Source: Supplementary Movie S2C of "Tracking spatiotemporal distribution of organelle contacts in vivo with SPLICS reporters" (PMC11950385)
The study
The authors use SPLICS, split-GFP sensors that become fluorescent where two organelles lie close together, to film four kinds of organelle contact in zebrafish sensory neurons, adult Drosophila wing sensory neurons and a mouse motor neuron-like cell line.

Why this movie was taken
It is part of the live imaging of the transgenic flies. The file carries no label; going by its lettering and the matching figure panel, it shows the short-range peroxisome-mitochondria reporter (UAS-SPLICS-S-P2A PO-MT, inserted at attP40), expressed in neurons with Gal4. The fly is about 2 days old, anaesthetised with CO2 and immobilised between coverglasses; the figure panel shows the wing nerve in the wing margin area. Green is reconstituted GFP marking contact sites. It is a single spinning disk view, described as a raw recording. The methods give 0.5 frames per second for 1-2 min; there is no printed clock or scale bar.

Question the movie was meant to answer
Where is the contact signal in these neurons, and does it change position over time, and if so how?

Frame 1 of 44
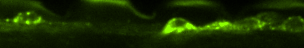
Sensory neurons of the adult fly's wing margin sit in a row beneath the cuticle, and their axons join the wing nerve that runs toward the thorax. In these neurons, as in other cells, mitochondria and peroxisomes share fatty-acid oxidation and redox control, and close apposition probably helps them exchange metabolites. The SPLICS reporter puts one GFP fragment on each organelle; the fragments can reassemble only where the two membranes lie within roughly 10 nm, so a bright spot marks a contact, not a whole organelle. Reassembled GFP is generally very stable, so the movie can test whether contacts stay put, jiggle or travel along the nerve, but is less suited to showing them come apart.

At the start, contacts are concentrated in the cell bodies. In the isolated neuron, discrete puncta ring a dark centre, almost certainly the nucleus, placing the contacts in the thin perinuclear cytoplasm. A neighbour farther along has a near-continuous, much brighter rim, probably from higher reporter expression or densely packed contacts blurring together. Between them the nerve carries only sparse, faint spots, so few axonal contacts are detectable. The smooth curved bands above the neurons are probably autofluorescent cuticle and bristle bases. One frame cannot yet reveal motion.

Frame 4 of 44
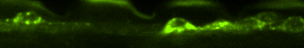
Over these first few frames, about 6 s at the stated rate, the peroxisome-mitochondria contacts hold their places. In the isolated neuron, the same puncta keep the same order around the nucleus, and the brightly labelled neighbour keeps its dense clusters on either side of and beneath its nucleus. Small changes in their outlines are no larger than frame-to-frame flicker.

The faint spots strung along the nerve beside the isolated neuron also stay put. That is informative because mitochondria carried by motors along fly wing axons typically move at several tenths of a micrometre per second, so a transported contact should have shifted by a few micrometres, a good part of a cell-body width. These contacts probably sit on organelles that are docked or confined in crowded cytoplasm. The interval is too short to exclude occasional runs, and the faintest axonal contacts could move unseen. The slightly clearer rim of one distant cell probably reflects a small focus change, not new contacts.

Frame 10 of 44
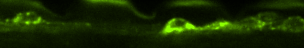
Most contacts remain anchored for another 12 s or so, but one axonal contact now begins to move. The spot nearest the isolated neuron's cell body sits still until about 10 s, then creeps toward the cell body, covering roughly a fifteenth of that cell body's length by 18 s. Spots farther along the string hold their places, so the wing is not drifting. Motor-driven mitochondria in fly wing axons can reach about 1 µm/s (PMC4732301). A creep this slow and short therefore looks more like an organelle pair loosely held in place, or a peroxisome sliding along a stationary mitochondrion; the reporter cannot tell which.

In the cell bodies, contacts stay put but not unchanged. In the brightest neuron, the gap between the compact cluster beneath the nucleus and the large end cluster fills in, probably because overlapping organelles shift slightly. In the isolated neuron, the puncta keep their order, while the outer part of the end cluster dims faster than the contact beneath the nucleus, so bleaching alone does not explain it; a small change in depth could. The neuron beside the brightest one keeps the spacing of its cluster and spots. Because reassembled GFP can itself tether membranes, persistence does not show that natural contacts last this long.

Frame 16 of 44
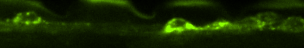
The axonal contact nearest the isolated neuron ends its slow approach to the cell body, about 30 s into the movie at the stated rate. It has covered about a tenth of the cell body's length since it began to move, and now lies close to a spot that stays fixed at the cell body's edge. The remaining spots of the string, including the brighter one at its end, keep their places. One mobile contact among stationary neighbours suggests that each contact is held, or released, individually rather than carried by movement of the whole axon.

In one of the dimly labelled cells beyond the brightest neuron, a faint contact probably creeps along the rim, away from the brightest neuron, but its signal is weak and could be two spots changing in brightness. In the brightest neuron, the band beneath the nucleus still bridges the large end cluster and the compact cluster, which were more clearly separate at the start; the band dims along with the rest of the cell, probably by bleaching. The isolated neuron keeps its perinuclear puncta in order, so movement in the cell bodies remains local at most.

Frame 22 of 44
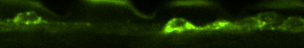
Two contacts now move abruptly, showing that not all peroxisome-mitochondria contacts are docked. At about 32 s the axonal contact nearest the isolated neuron jumps back away from the cell body within one 2 s step, stays there for about 10 s, then at 42 s darts inward again, reaching the fixed spot at the cell body's edge. Each step is about a tenth of the cell body's length, and the other axonal spots hold still. Sudden steps in both directions fit brief pulls by opposing motors better than passive drift. In fly wing axons a day after eclosion, transported mitochondria hardly ever switch direction (PMC4732301), whereas short oscillations are common for peroxisomes in cultured hippocampal neurons (PMC6307868), so the peroxisome may set this behaviour.

Among the crowded cells beyond the brightest neuron, a second contact leaves its place and slides along the nerve direction into a dense clump between 32 and 36 s. The edge of the clump brightens as it arrives, so the contact has moved rather than faded. The brightest neuron's clusters and the isolated neuron's perinuclear puncta keep their positions.

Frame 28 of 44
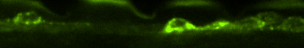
The axonal contact nearest the isolated neuron reverses again, moving back out along the nerve. From beside the cell body it steps away between 44 and 46 s and by 54 s lies slightly beyond its position at the start of the movie, about a fifth of the cell body's length from its innermost point. The other spots of the string stay in place. This is bidirectional shuttling over a short stretch: the organelles carrying the contact probably engage opposing motors by turns, or a peroxisome slides to and fro along a mitochondrion. The contact survives each reversal, as expected of stable reassembled GFP. The contact that entered the dense clump beyond the brightest neuron remains there.

In the isolated neuron's cell body, the end cluster away from the axonal string briefly becomes brightest on the side toward the nucleus, then evens out, while the cluster as a whole stays put. The contact above the nucleus dims by about a quarter without moving, somewhat more than the one beneath. Organelles turning or shifting slightly in depth would explain both; neither shows a contact separating.

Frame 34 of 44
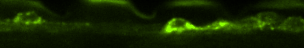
Both mobile contacts travel again. The axonal contact holds its outward position until about 58 s, then runs back to the isolated neuron's cell body in 4 s, covering about a fifth of the cell body's length, and merges with the fixed spot there. The rest of the string keeps its spacing to within a slight wobble. At 58 s the second contact starts to leave the dense clump beyond the brightest neuron. The clump's edge falls back to its earlier brightness and a spot reappears beside it, returning along the path by which it came. Such fast, reversible runs probably reflect alternating motor pulls against a tether that keeps the organelles local.

The brightest neuron also rearranges its contacts. Between about 60 and 66 s the compact cluster beneath its nucleus edges toward the large end cluster by less than a tenth of the cell body's length; the notch between them fills while a dim gap opens on the other side. The rest of the rim stays put, so the cell is not drifting, but depth changes among overlapping contacts could mimic this. In the isolated neuron, the contact above the nucleus stays dimmer without moving.

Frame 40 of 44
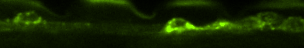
The two mobile contacts settle over the 12 s to about 78 s. The axonal contact stays beside the isolated neuron's cell body, where it can again be told apart from the fixed spot next to it. The contact that left the dense clump beyond the brightest neuron regains roughly the place it occupied at the start of the movie. A return to the same place suggests a preferred docking site or a short track, such as a microtubule or an elongated mitochondrion along which the peroxisome can slide. The other axonal spots hold their spacing.

The brightest neuron's compact contact cluster eases back over the same period, partly undoing its earlier shift, and the notch separating it from the large end cluster reopens. The end cluster and the rest of the rim hold their places, so whole-cell drift is unlikely, and the reversal fits confined jostling rather than a directed run. Flicker in the bridge between the clusters does not show contacts forming or separating. The isolated neuron keeps its perinuclear puncta in order.

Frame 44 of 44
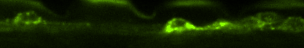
A second axonal contact sets off in these last 8 s. A faint spot in the middle of the isolated neuron's string, in place until then, leaves its site and moves steadily toward that neuron's cell body, covering about a fifth of the cell body's length by 86 s and speeding up as it goes. The spots on either side of it do not move. It makes no reversal before the recording ends, so this is the movie's best candidate for a directed motor run, probably toward the cell body if the string lies in this neuron's own axon. The contact that shuttled earlier stays parked beside the cell body, and the one that returned from the dense clump holds its regained place.

In the cell bodies, the contacts end with no net travel: the brightest neuron keeps its compact cluster beside the large end cluster, and the isolated neuron keeps its perinuclear puncta. Across the movie, contacts are thus concentrated around nuclei and mostly docked, while a small minority along the nerve shuttle or travel. Stable reassembled GFP still prevents any measurement of natural contact lifetime, and CO2 anaesthesia might dampen motility.

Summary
Wing sensory neurons carry one GFP fragment on peroxisomes and the other on mitochondria, so, if this is the PO-MT reporter the lettering suggests, each spot marks where the two organelles lie within roughly 10 nm. In other cells this pairing is linked to shared lipid and redox metabolism. Contacts are concentrated around the nuclei, as discrete puncta in the isolated neuron and a near-continuous rim in its brightest neighbour, with few along the nerve. Most hold their places to the end, but a few move. From about 10 s the axonal contact nearest the isolated neuron creeps toward the cell body; it jumps out at 32 s, in at 42 s and out again by 54 s, then returns at 58–62 s and stays. A contact beyond the brightest neuron enters a dense clump at 32–36 s and leaves it from 58 s, back near its starting place by about 76 s. From about 80 to 86 s a second axonal contact travels toward the isolated neuron. In the brightest neuron a compact cluster shifts slightly at 60–66 s and partly returns. Most puncta dim gradually, probably mainly by bleaching. Most contacts are therefore docked, with a mobile minority that shuttles over short distances.

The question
The movie answers this. Contact signal is densest in the perinuclear cytoplasm of the cell bodies and sparse along the nerve (frames 1 to 44). Most contacts do not change position, but a minority do: one axonal contact moves back and forth over about a quarter of the cell body's length (frames 7–32), another runs in one direction (frames 40–44), and one near a dense clump makes a round trip (frames 17–40). Neighbouring spots stay still, so these are not wing drift, and the clump brightens while the contact is inside it. The shift of a cluster in the brightest neuron (frames 31–40) is smaller and could come from depth changes. Without a scale bar speeds cannot be given in micrometres. Movement between exposures, motion in depth and very faint contacts could still escape, and contact formation or loss cannot be judged.

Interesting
First, a contact can reverse direction several times and survive. Fly wing mitochondria rarely switch direction a day after eclosion (PMC4732301), while in cultured hippocampal neurons many peroxisomes make short oscillations (PMC6307868), so the peroxisome may drive it, perhaps sliding along a still mitochondrion. I am confident of the movement, not of the mechanism. Separate markers for each organelle, filmed faster, with microtubules or motors disrupted, would test it; because reassembled GFP hardly dissociates (PMC7714769), it may also yoke the two organelles together.

Second, axons show far fewer contacts than cell bodies. Peroxisomes may be scarce there, as reported for mature projection neurons in other work (cited in PMC6307868), or axonal mitochondria may pair with them less often. I am confident of the pattern in this plane, but not of the cause. Organelle markers in z-stacks would give contacts per organelle.

Third, neighbouring neurons differ strongly in brightness. Metabolic state or cell type could explain this, but unequal reporter expression is at least as likely; a co-expressed reference fluorophore would separate these.

